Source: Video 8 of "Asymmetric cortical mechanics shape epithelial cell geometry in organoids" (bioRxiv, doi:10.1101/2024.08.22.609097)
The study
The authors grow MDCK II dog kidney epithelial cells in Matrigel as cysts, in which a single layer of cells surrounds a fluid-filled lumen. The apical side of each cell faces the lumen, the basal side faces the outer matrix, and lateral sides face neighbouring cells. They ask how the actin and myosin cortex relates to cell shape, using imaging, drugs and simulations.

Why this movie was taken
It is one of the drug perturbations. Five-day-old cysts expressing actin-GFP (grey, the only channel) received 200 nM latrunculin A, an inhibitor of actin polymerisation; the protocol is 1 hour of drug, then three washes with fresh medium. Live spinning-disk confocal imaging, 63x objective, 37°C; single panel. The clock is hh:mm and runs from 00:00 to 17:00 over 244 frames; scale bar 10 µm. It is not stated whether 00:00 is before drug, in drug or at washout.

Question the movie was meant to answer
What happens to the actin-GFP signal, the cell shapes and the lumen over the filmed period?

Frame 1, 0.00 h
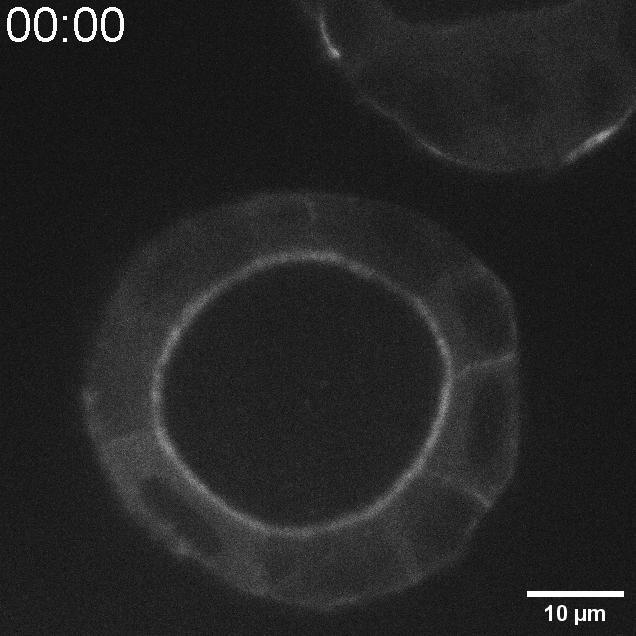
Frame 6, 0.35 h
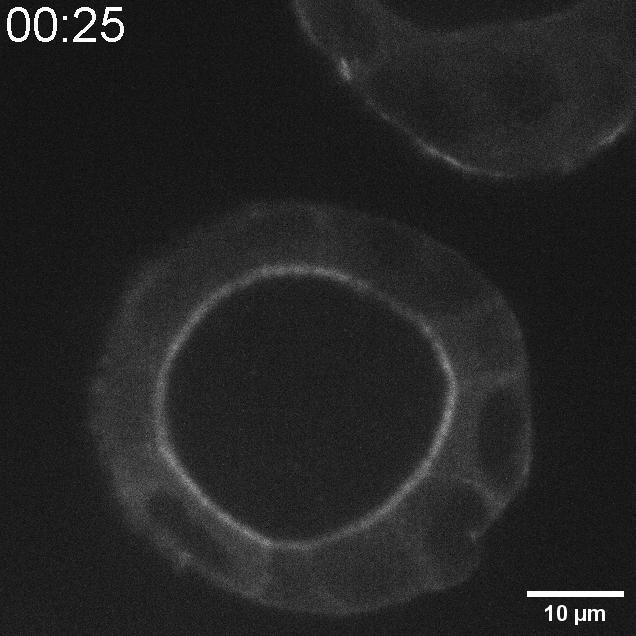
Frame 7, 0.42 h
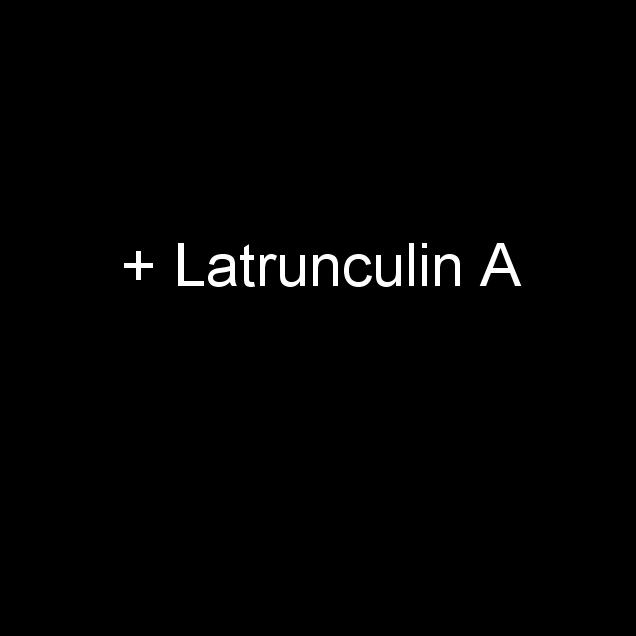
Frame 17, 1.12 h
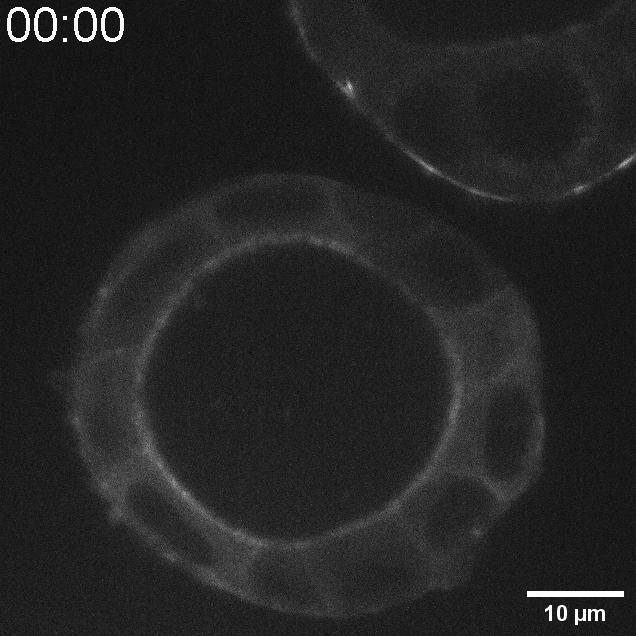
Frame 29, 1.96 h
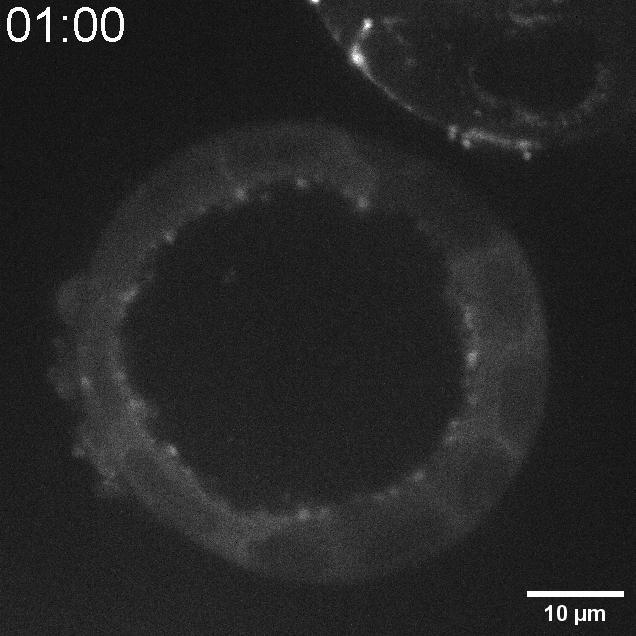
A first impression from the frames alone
The incomplete apical recovery after washout may be dilution over a stretched surface rather than missing actin. Seen, from my earlier estimates: at about 00:50 after washout the band is nearly continuous but only about two-thirds as bright as before drug, and the lumen is about 36 µm wide instead of 30 µm. Inference: if apical area scales as diameter squared, the same actin spread over that surface would read about 0.69 of baseline, close to the observed value. Near 09:35, when the lumen is back to about 29 µm, apical enrichment is also back. So total apical actin may recover within an hour, and the later hours may mainly be area shrinkage. The rule fails elsewhere: stretch explains only part of the 30% drop in the first drug image, and by 17:00 (lumen about 21-22 µm) enrichment is about 1.25, well below the roughly 1.9 predicted. Actin must therefore be lost in drug and shed or turned over late. The comparison mixes absolute signal with a cytoplasm ratio, so it is only suggestive.

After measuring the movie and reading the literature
Apical actin and lumen size after drug washout
In one kidney cyst, within about an hour of washing out an actin-blocking drug, the estimated total actin lining the cavity was near its starting level although the lining looked dim because the cavity had swollen, but from one to nine hours the rest of the cell brightened about as much, so shrinking surface area is not shown to be the cause of the slow recovery.

The tests that would decide this (actin integrated in 3D, a membrane or volume marker, cysts inflated without drug) cannot be run on these films. What follows is one washout cyst in one plane.

After latrunculin washout the cyst rebuilds the actin band facing its cavity, but the band stays dim for hours. The first reader suggested the actin was already back and only spread over a swollen surface.

The observation holds. I traced the lumen in every image. At 40-60 min after washout the band was 0.58 of its drug-free level and lumen area 1.63; spreading predicts 0.61. Their product, total apical actin if the cyst is a sphere, was 0.95, and 1.04 +/- 0.07 from 01:00 to 08:45. Using perimeter, the one-hour total is only 0.75. By the end of drug the product had fallen in 3 of 3 Movie 7 cysts, though one held it near 1 for the first half hour.

The early half of the interpretation fits. Relative to cytoplasm the band climbed from 0.64 to 0.94 in two hours while area hardly changed, so actin was reassembled.

The later half is not shown. From 01:00 to 08:45 band and cytoplasm followed similar powers of area (-1.28 and -1.20); their ratio had none detectable (-0.09, interval -0.50 to 0.46). The interval is wide, a slope of -0.59 remains after allowing for cytoplasm, and area and time are nearly collinear (r -0.987). After about 09:35 the result reverses: the ratio rises as area falls (-0.94), and the product reaches 1.48, more than area loss alone gives.

Movie 9, one shrinking cyst without latrunculin, does not settle it. Band and cytoplasm brighten together at first, with the band slightly ahead (ratio -0.35, interval -0.46 to -0.15), then the relation to area disappears; the product climbs to 1.25 and returns to 1.00. So a constant product was not repeated.

Why the whole cell brightens is untested. Noise shows no display rescaling. More actin-GFP, water loss or better optical sampling of thicker cells are possible. Apical actin exchanges in about 100-120 s, so hours of constant amount would need regulated assembly, not storage.

The paper reports rebuilding and shape recovery in about 10 h and plots ratios before, in drug and at 11 h; it does not compare amount with area in the passages and figures I read. The nearest other paper I opened found higher cortical actin in domes than in flat sheets. What is new is modest: in one cyst, the area-weighted apical signal returns hours before shape.

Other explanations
A. Apical-specific dilution of a conserved amount (reader's idea). For: product 1.04 +/- 0.07 for 8 h; ratio slope -0.94 after 09:35; Movie 7 cyst 2 early in drug; residual slope -0.59. Against: ratio plateau 0.82-0.86 while area falls from 1.44 to 1.04; short-term fluctuations do not covary (detrended r -0.08, a check, weak test); Movie 9 product not constant; apical actin exchanges in about 100-120 s, about 70% mobile (read off Fig. 4), so passive storage is unlikely and a set amount needs regulated assembly. About 0.25 as main cause of the 1-9 h rise.
B. Reverse causation, the authors' view: denser actin shrinks the lumen. For: lumen widens as actin is lost in 3 of 3 LatA cysts; during drug and the first hour of washout, detrended area and excess are anticorrelated (r -0.80 and -0.83, n = 13 each). Against: area-weighted amount is near baseline hours before shape. About 0.5 as contributor.
C. Optics or geometry: thinner shell (6.5 against 7.3-7.8 um), nuclei in the strip, plane drift, microvilli alignment (flagged by the paper). Against: 80th-percentile cytoplasm measure agrees. About 0.4 as contributor.
D. Swelling at medium change. For: first drug image has cytoplasm 0.82-0.94 and shell volume 1.11-1.18 here and cytoplasm 0.82-0.84 in Movie 7 cysts 2 and 3; against: 0.98 in cyst 1. No DMSO film. About 0.3.
E. Bleaching or display change: under 0.05 as main cause; signal rises, noise stable.

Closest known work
Nearest: the source preprint 10.1101/2024.08.22.609097 (opened by passages): same experiment; rebuilding, shape back in about 10 h, apical/basal ratio before, in drug and at 11 h. What is left as new: a time course in one cyst showing the area-weighted apical signal near baseline within an hour, hours before shape, and the shared cytoplasm rise. PMC10690596 (opened by passages): MDCK dome cells have higher cortical actin intensity than flat monolayers; same tissue around a lumen, opposite to simple dilution; no washout in passages read. PMC12238380 (opened by passages): MDCK lumen fusion with inflation and osmotic shock; no actin density against area in passages read. PMC6520229 (Latorre 2018, tried, not in the open collection): from memory links stretch to cortical actin dilution; a lead only, so prior reports of dilution are not excluded. PMC12346661, PMC4736046: search listings only, not opened.

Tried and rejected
Perimeter instead of area: 0.75 at 40-60 min, 1 only at about 7:30-8:45. Share of cyst GFP (product / cytoplasm x shell volume): 1.14 at 00:50, 1.20 at 01:00, then 0.74-0.93 between 02:35 and 09:35, so the apical share is not constant. Outer-boundary tracing: first version failed after about frame 190, second doubtful after about 165; late volumes unused. Neighbour cyst as brightness control: fixed box fell into lumen; strip version is noisy (0.41-1.06 in drug and early washout, 1.85 at frame 71 on a tiny mask, 1.4-2.0 from frame 155) and only suggests brightening. Area-plus-time regression: too collinear. Ratio slope depends on window: +0.46 (52-110), 0.01 (52-145), -0.10 (52-155), -0.57 (145-230) with whole-epithelium normaliser, the last affected by failed tracing. Movie 9 as a clean repeat: rejected after splitting. Movie 7 panel 3 identity: inconclusive (match 0.44). Sector correlation of band with cytoplasm 0.83-0.95 supports cytoplasm as normaliser for uneven expression, though optical blur would also raise it.

